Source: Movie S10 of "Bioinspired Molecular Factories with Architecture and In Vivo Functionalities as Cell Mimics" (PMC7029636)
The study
The authors make giant plasma membrane vesicles (GPMVs) bud from human HepG2 liver carcinoma cells preloaded with artificial organelles, which are polymer nanovesicles holding the enzyme horseradish peroxidase. They call the loaded vesicles molecular factories (MFs).

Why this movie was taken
It belongs to the enzyme activity tests. Here the organelles hold peroxidase but lack OmpF, a bacterial channel porin used to let small molecules cross the polymer membrane. The vesicles are given Amplex UltraRed, a non-fluorescent substrate that peroxidase plus hydrogen peroxide turns into a fluorescent resorufin-like product (RLP, red). A 543 nm laser is used to raise reactive oxygen species locally. Confocal microscopy; red is overlaid on a grey image. Scale bar 10 µm; frame interval not stated.

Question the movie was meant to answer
Does red fluorescence in the vesicles change over time when the organelles have no OmpF, and if so where?

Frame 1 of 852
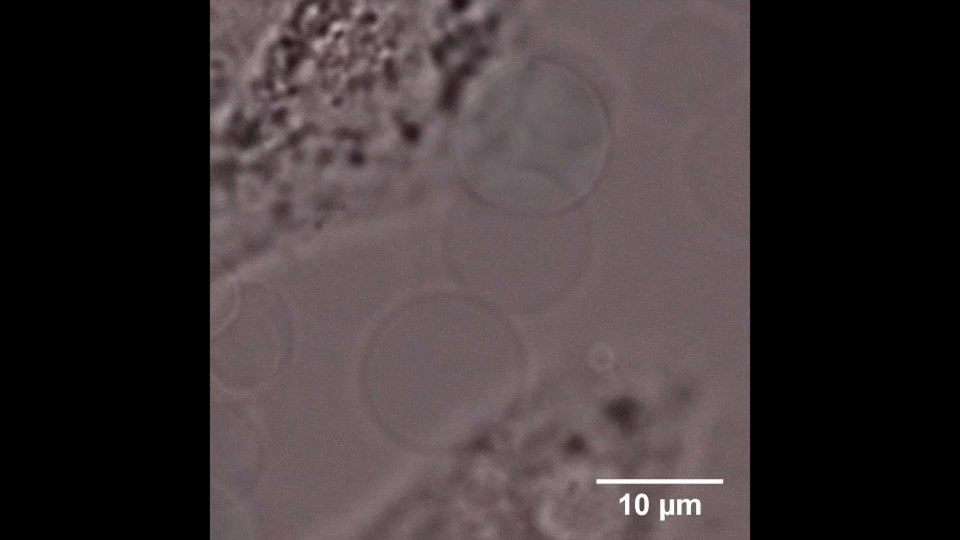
HepG2 cells have shed giant plasma membrane vesicles here: smooth spheres, the largest about 12-13 µm across, lie beside granular cell bodies packed with organelles. In GPMVs generally, the plasma membrane lifts off the cortical cytoskeleton and carries cytosol and membrane proteins with it but no nucleus, giving a cell-like compartment without a working cytoskeleton. The uppermost vesicle abuts a cell and may still be attached. The arc inside it could be an internal membrane or an overlapping vesicle. The polymer organelles themselves are not distinguishable, so this frame cannot show which vesicles are loaded.

The reaction needs Amplex UltraRed and peroxide to cross two barriers, the vesicle membrane and then the polymer wall around the peroxidase. OmpF normally opens the second. If the wall is tight without it, the enzyme should stay idle even when laser light raises reactive oxygen species; a rise in RLP would point to leakage, free peroxidase or product made elsewhere.

At this point no vesicle has accumulated RLP. Only faint, speckled signal spreads through the medium and most vesicles, perhaps dilute product or detector noise. The uppermost vesicle looks weaker than its surroundings, so it may exclude the dye, though its different transmitted-light contrast could also explain this.

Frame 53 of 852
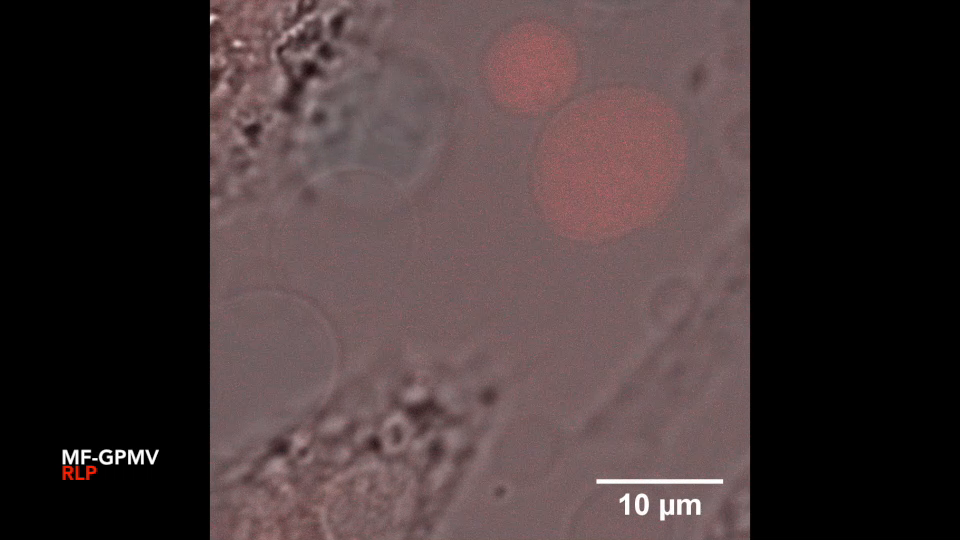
RLP is already building up in one vesicle. The smaller vesicle, faintly outlined earlier, first shows clear signal as the focal plane shifts, but it then keeps brightening through successive scans while plane and field hold still, roughly doubling its signal above the medium. The granular cell patch jumps with the focus shift and then stays level, so focus alone does not explain the vesicle's rise. Its larger neighbour comes into view as the field moves and is also filled. Because the plane changed, the start of the reaction cannot be timed.

The signal fills each lumen evenly rather than marking spots, as expected if product diffuses freely and the membrane slows its escape. Vesicles only micrometres away stay at or slightly below the medium. The cell's patchy signal shows no clear conversion, since it came with focus. If OmpF is absent, leaky polymer walls or free peroxidase could explain the vesicles, as could HepG2 carboxylesterases, known to convert the related Amplex Red (PMC4708625), or photo-oxidation. Dark vesicles probably lack enzyme or leak product.

The arc in the uppermost vesicle now looks like the rim of an overlapping neighbour.

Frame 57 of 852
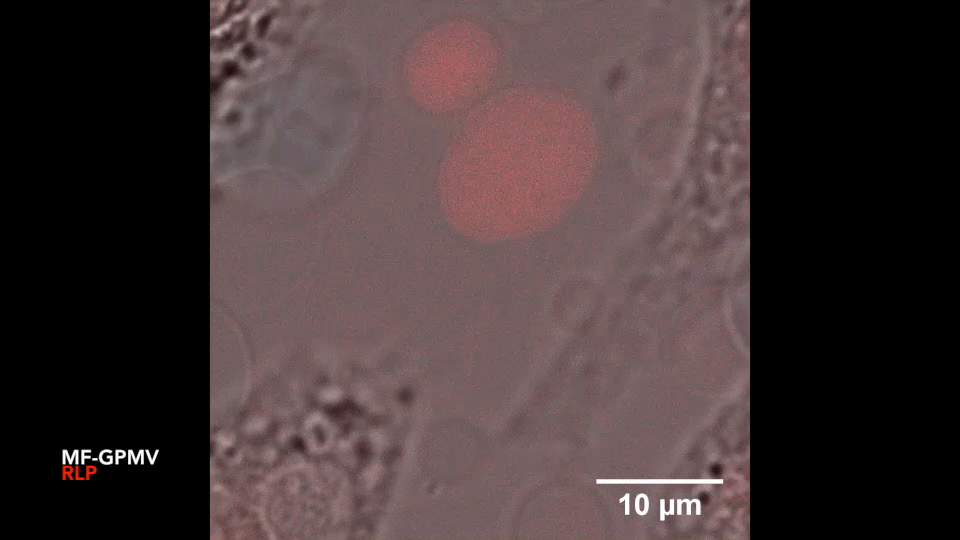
The two RLP-filled vesicles keep their product while the medium and nearby vesicles stay close to background. The larger one looks brighter and now nearly matches its smaller neighbour, but this rise arrives abruptly as the field shifts sideways, so a change of optical section or position in the field is as likely as fresh catalysis. The product still fills both lumens evenly and stops at the membrane, consistent with free diffusion inside and slow escape.

A third vesicle, brought more fully into view near the lower edge, holds only weak signal. Vesicles therefore seem to vary by degree rather than being simply on or off, perhaps through differing enzyme load, substrate entry or leak.

The larger vesicle also looks more elongated. Without a working cortex its membrane could be deformed easily, though scanning during the field movement could produce the same stretch. None of this yet separates peroxidase activity from OmpF-independent conversion.

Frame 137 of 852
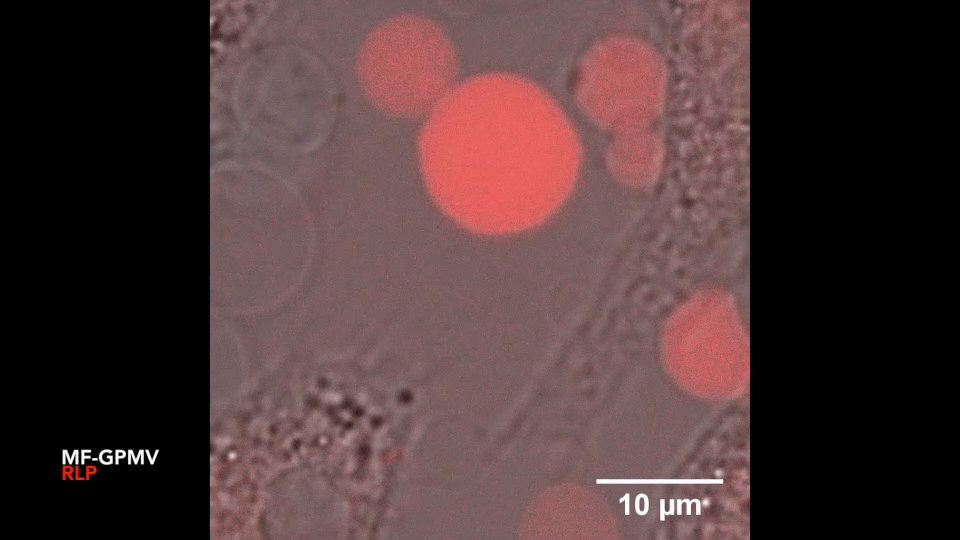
RLP is now building up inside individual vesicles, and at different rates. The largest vesicle brightens steadily and overtakes its smaller neighbour, which roughly doubles its signal above the medium and then levels off or dims slightly. Much of the large vesicle's rise comes while nearby cell granules keep nearly the same focus, so conversion or product retention is a better explanation than optical section alone. Later focus changes complicate the comparison, and its final levelling is close to display saturation.

Two vesicles against the neighbouring cell, another overlapped by a dark vesicle, and the lower one also gain RLP; the first three start at or barely above the medium, so the earlier differences in degree may partly have been timing. The medium changes little and two vesicles across the gap stay dark, which argues against uniform photo-oxidation. Each bright vesicle probably makes its own product and holds it behind its membrane.

If OmpF is truly absent, leaky polymer walls, free peroxidase or retained HepG2 enzymes could explain this; the clip's uncertain condition also matters. The large vesicle is round again, so its earlier elongation was probably a scanning distortion.

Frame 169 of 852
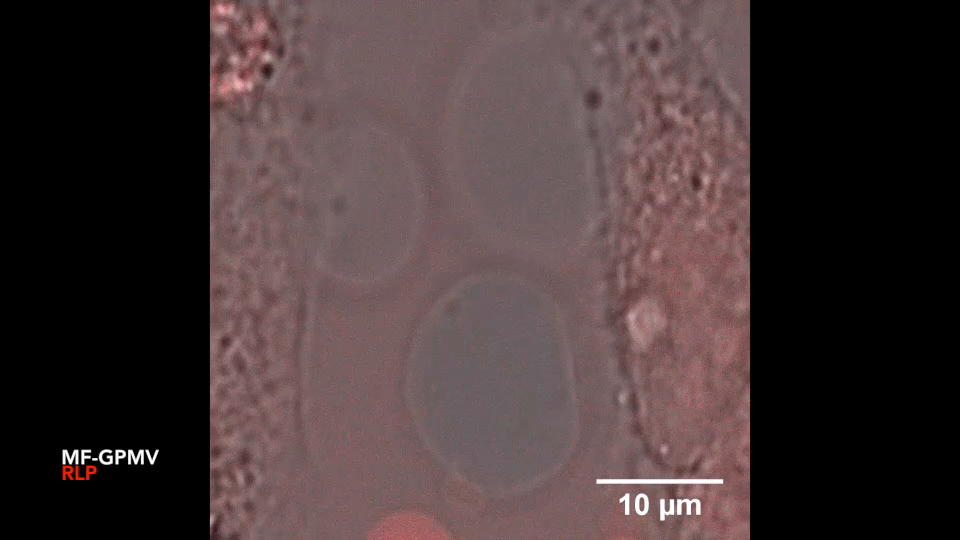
The vesicle population now includes GPMVs that hold less RLP than the medium, so they seem to exclude it. As the field moves along the gap between the cells, three more vesicles come into view. One, only a few micrometres from the RLP-filled group, has clearly less signal than the medium, while the other two are closer to it. A vesicle that freely leaked product should match the medium, not fall below it. Amplex UltraRed and peroxide cross cell membranes passively in HeLa cells (PMC5859287), so substrate probably enters these vesicles too, and darkness more likely means little active enzyme behind a membrane that product crosses slowly.

The largest vesicle keeps its brightness until it leaves the field. The small one beside it dims a little, and the vesicle against the cell now slightly outshines it, so loss or bleaching may have overtaken production in the small one. No product visibly reaches the dark vesicle. Stretching recurs during field movement, confirming it as scanning distortion.

One cell edge carries strong granular signal, perhaps from cellular conversion, dye trapped in organelles or autofluorescence.

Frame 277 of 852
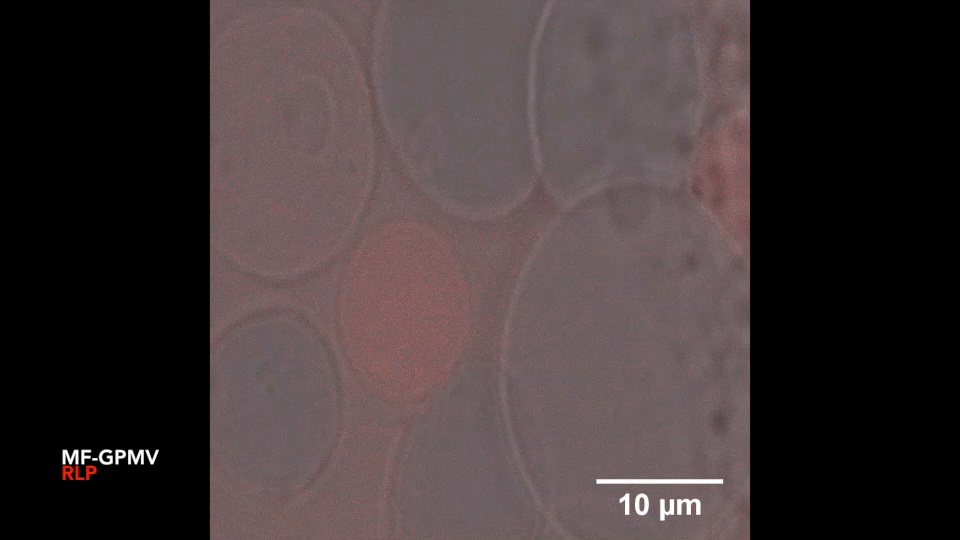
RLP build-up starts again in a GPMV elsewhere in the culture. After the field passes over several cells, it reaches a new cluster where one vesicle first matches the medium and is barely visible, then brightens above it over successive scans, filling its lumen evenly while close neighbours do not change. Signal that is absent on arrival and rises under scanning suggests that conversion begins with local laser exposure, although the field also moves during this time.

Several neighbours, including one more than 19 µm across, again show less signal than the medium, supporting exclusion of product across many vesicles. Another, with an internal outline, roughly matches the medium, as a permeable vesicle would, so leak remains possible for some vesicles.

The granular cell region stays strongly bright while in view, without visible spread to nearby vesicles. These are different vesicles from the first group, so the interval gives no comparison with it and no test of OmpF.

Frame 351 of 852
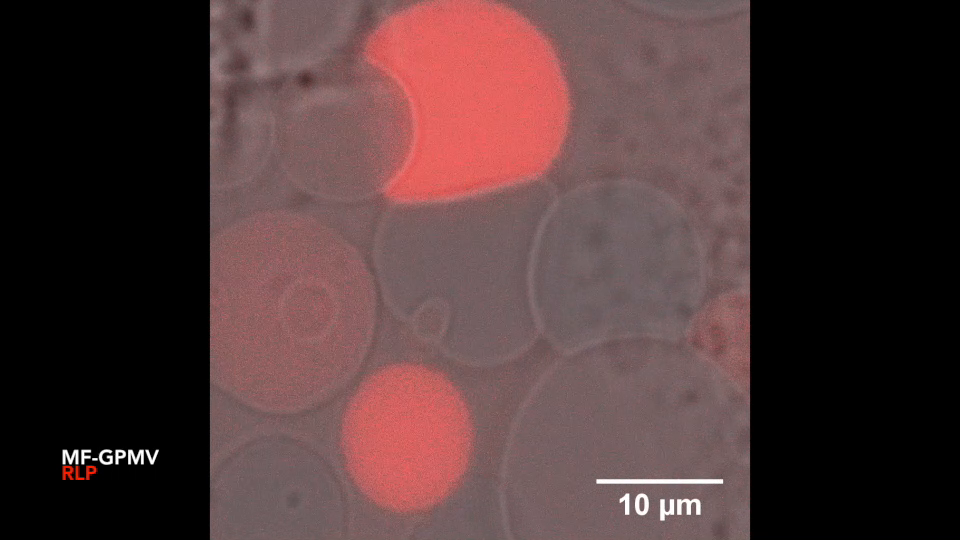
Several GPMVs are now producing RLP faster than they lose it. Once the field settles, the small vesicle from the last note brightens steadily. A larger vesicle, indented by one neighbour and flattened against another, starts dimmer, then overtakes it and approaches display saturation. Since the outlines hold nearly still, focus drift cannot explain the rise. The vesicle with the internal ring also climbs above the medium, but slowly, so it is not simply equilibrated with it.

The product stays even inside and drops sharply at shared contacts, so the membranes hold it well. The dark vesicle below the flat contact nevertheless gains a little signal through its lumen while staying under the medium, perhaps by slow entry of dye. The glow in the indenting neighbour is strongest at the contact and is probably mostly overlap.

The rise during steady scanning fits laser-generated peroxide feeding peroxidase. Resorufin under green light is also known to drive autocatalytic photo-oxidation of Amplex Red (PMC7954804), so self-amplifying photochemistry could contribute. If OmpF is absent, peroxidase activity would require leaky polymer walls or free enzyme.

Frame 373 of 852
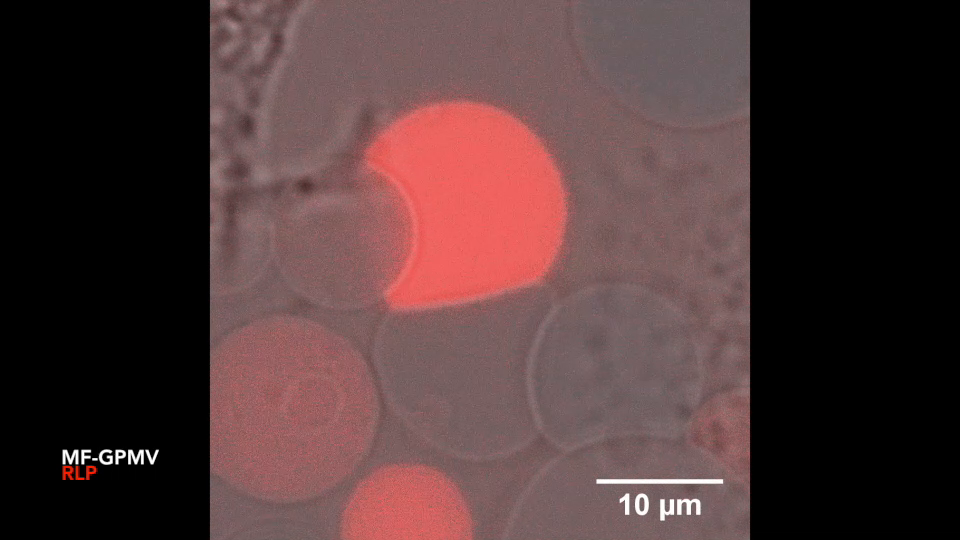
The RLP-rich vesicle keeps its product behind intact contacts with its neighbours. After the field shifts and settles, it stays evenly bright, but near display saturation further production could go unseen. The ringed vesicle shows at most a small gain, so it still converts substrate slowly or loses product faster.

The indentation survives the movement, so it is real and not a scanning stretch. The smaller neighbour bulges into the bright vesicle, as expected if it has the higher internal pressure, while the nearly flat lower contact suggests similar pressures on both sides. Neither neighbour fills to anything like the bright vesicle's level, which argues against an open fusion pore. The indenting vesicle's far side is now just above the medium, with a brighter haze at the contact that still fits overlap.

The small rounded pocket in the dark vesicle below fades and that vesicle's outline looks smoother, while the ring in the slow vesicle becomes doubled. Since both blur together, a slightly different focal plane is likelier than membrane remodelling. Another vesicle entering nearby also has less signal than the medium.

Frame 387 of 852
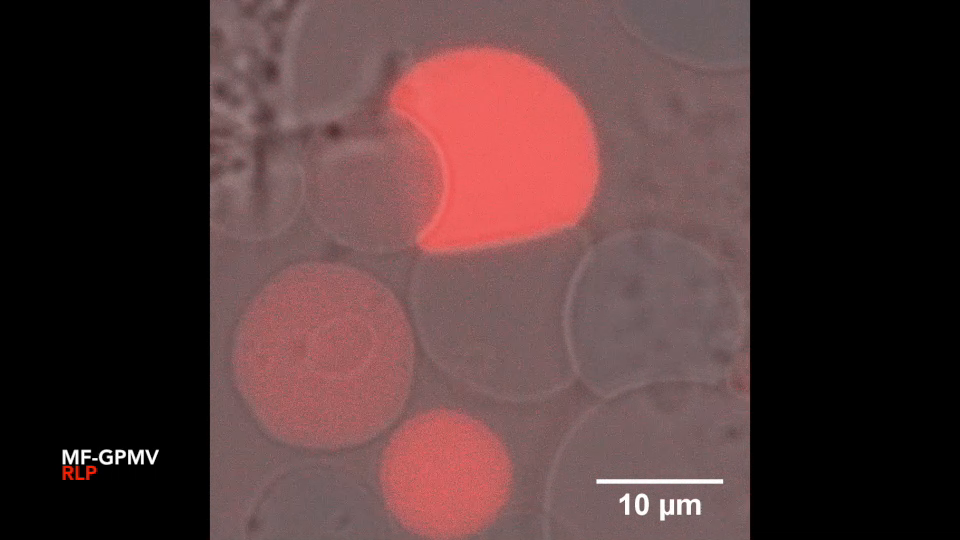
RLP production slows or stops in one GPMV while a neighbour keeps converting. The small vesicle, now fully in view, is evenly filled and marginally dimmer than before, so escape or bleaching may balance its production. The ringed vesicle remains much weaker but gains a little more. The indented vesicle is too close to display saturation to judge.

The indenting neighbour shows two components. A haze is graded from the contact, whereas a small dye in a watery lumen should even out over a few micrometres in well under a second, so a curved contact overlapping in depth explains it better than a leak. Beneath that haze, the far side is evenly brighter than the medium and steps down at its rim, which suggests that this vesicle also holds a little RLP, made inside or slowly admitted. The dark vesicle below now roughly matches the medium, though the focal plane also changed.

In the ringed vesicle, signal is similar on both sides of the ring, so the ring is either permeable to RLP or belongs to a structure mostly outside the optical section. Nothing here tests OmpF.

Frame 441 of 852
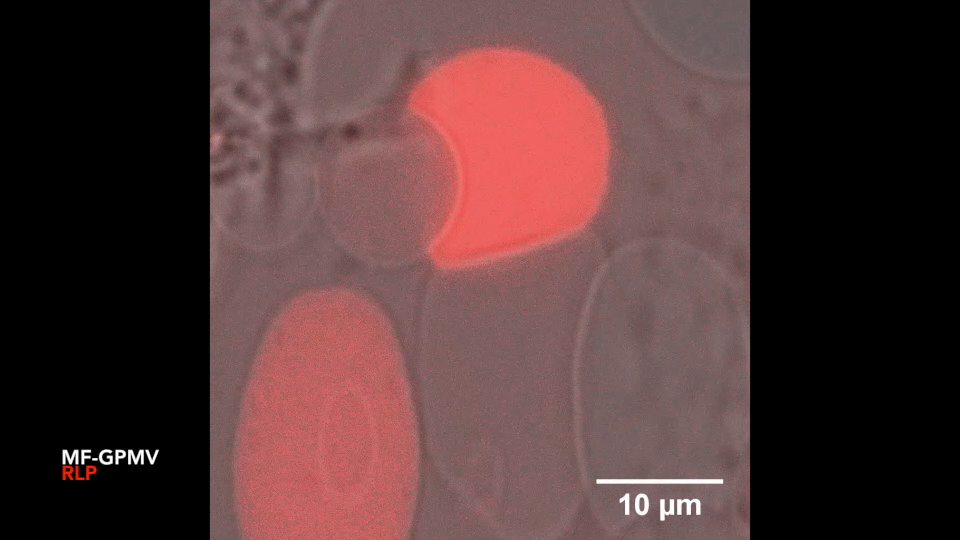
The ringed GPMV is now gaining RLP steadily, while the small vesicle beside it fades slightly before the field distorts. Because these neighbours change in opposite directions under the same laser and the medium changes little, a general change in illumination or detector gain is unlikely. The ringed vesicle must be making product faster than it loses it. The small vesicle may be running short of substrate, bleaching or leaking; over-oxidation of resorufin to a non-fluorescent product by peroxidase and excess peroxide is also known.

RLP stays similar on both sides of the ring, which shifts slightly within the lumen, as a loosely held internal vesicle or a change of focus would produce. The dark neighbour's small pocket reappears, supporting focus over remodelling. Its lumen, once clearly below the medium, now matches it evenly well away from the brightest vesicle. Dye has therefore probably equilibrated slowly across its membrane, although out-of-focus light could add, while a more distant dark GPMV stays low. The final elongation of the lower vesicles is scanning distortion. Conversion continues, but its dependence on peroxidase or OmpF remains unresolved.

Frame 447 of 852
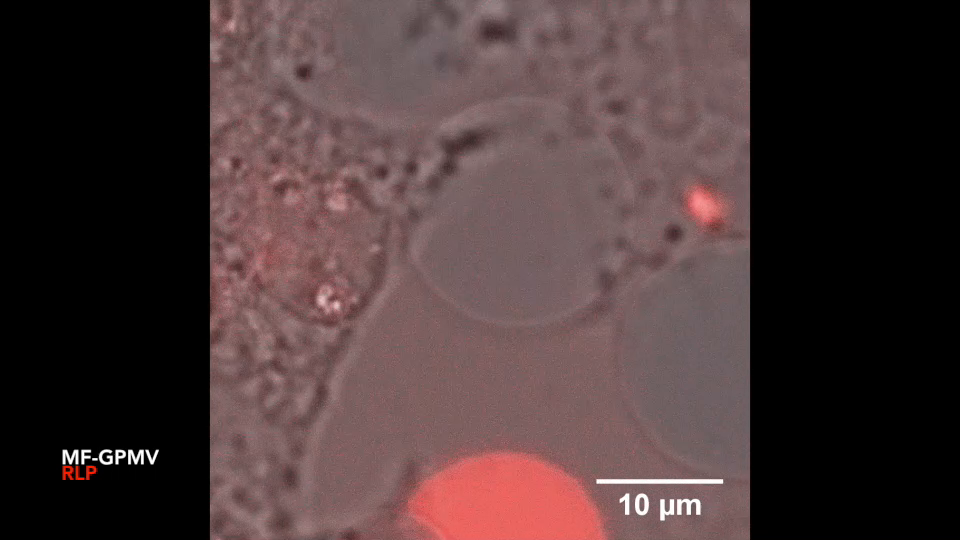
RLP remains a property of individual compartments as the field moves beyond the indented vesicle, which keeps its bright, even lumen. Two large GPMVs close by again hold less signal than the medium; one, about 17 µm across, lies against granular cell material and may still be attached. Their darkness so near a strong source fits membranes that keep dye out, though contrast differences may contribute. The medium shows no broad gradient around the bright vesicle, so escape is slow or quickly diluted.

The neighbouring cell carries weaker, uneven signal, with its brightest granules inside a rounded region. Unlike a GPMV, it keeps organelles that could trap dye or fluoresce on their own, but these granules are also refractile. A compact body about 3 µm long between the dark vesicles is strongly bright. It could be a small loaded vesicle or dye-binding cell debris, and is far too large to be a single polymer organelle. These structures came in with the field movement, so the interval gives no reaction rate and no test of OmpF.

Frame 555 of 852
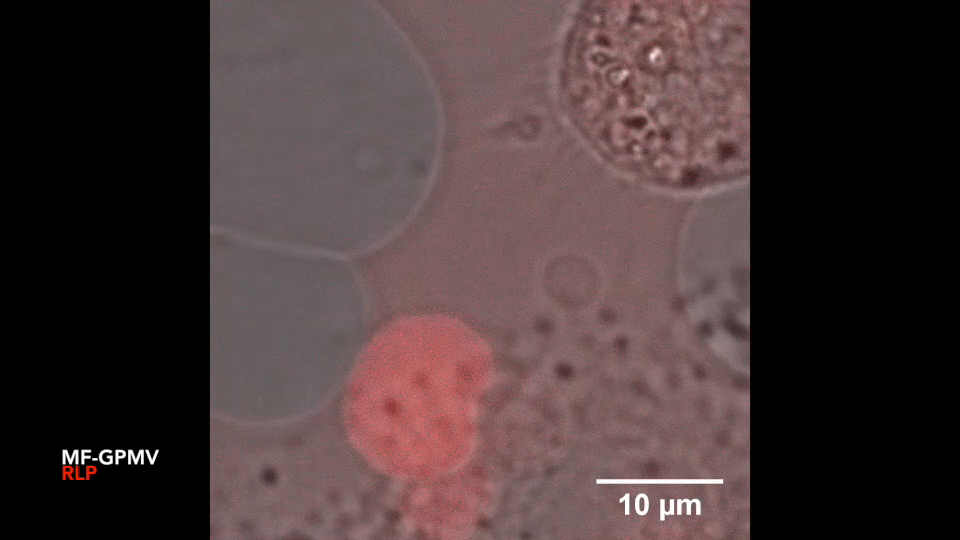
RLP appears to build up within one newly reached compartment while two large GPMVs beside it stay below the medium. This roughly 12 × 13 µm body is faint when first seen at the field's edge, then brightens over successive views as it moves inward. Nearby granules keep similar focus early on, so conversion under laser scanning is plausible, but its changing position prevents a firm rate.

Unlike the smooth, empty-looking GPMVs, it is notched, has dark spots and meets a weaker, granular RLP-bearing area of the cell. It may be an attached bleb or GPMV holding cell material, or even a nucleus with dye-excluding nucleoli. The spots could also be overlying granules, which occur nearby. Cellular conversion therefore remains possible, and OmpF is untested.

The dark vesicles share a nearly flat contact, suggesting similar internal pressures. A nearby rounded cell has only weak, patchy signal. In sharper focus, the compact body from the last note looks angular, favouring dye-binding debris over a vesicle.

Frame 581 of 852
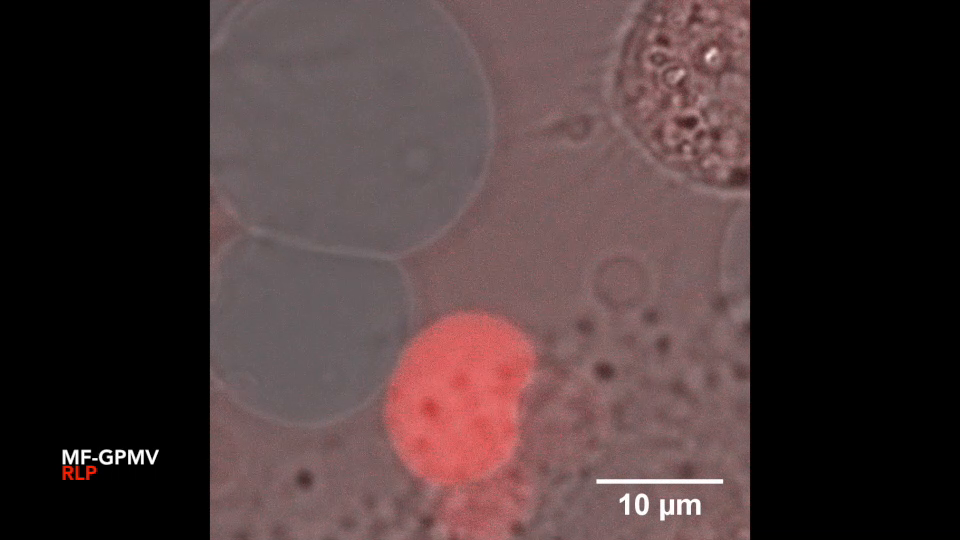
The notched compartment is still gaining RLP, and the rise is now convincing: it brightens progressively while its outline, dark spots and neighbouring granules keep nearly the same focus. Product is therefore accumulating faster than it escapes or bleaches, and the earlier brightening was probably not just a result of its changing position.

The granular area beneath changes much less, leaving a sharp step at the boundary. An open bleb neck should let a small dye even out across it, and nuclear pores should too unless the dye binds inside. A sealed compartment making its own product is thus somewhat likelier than a nucleus. The dark spots keep their arrangement, so they are anchored or lie on adjacent cell material, not drifting freely in a watery lumen.

The dark GPMV abutting it, about 15-16 µm across, gains no visible RLP, so laser exposure alone is not enough. Cellular enzymes remain possible, and OmpF is untested.

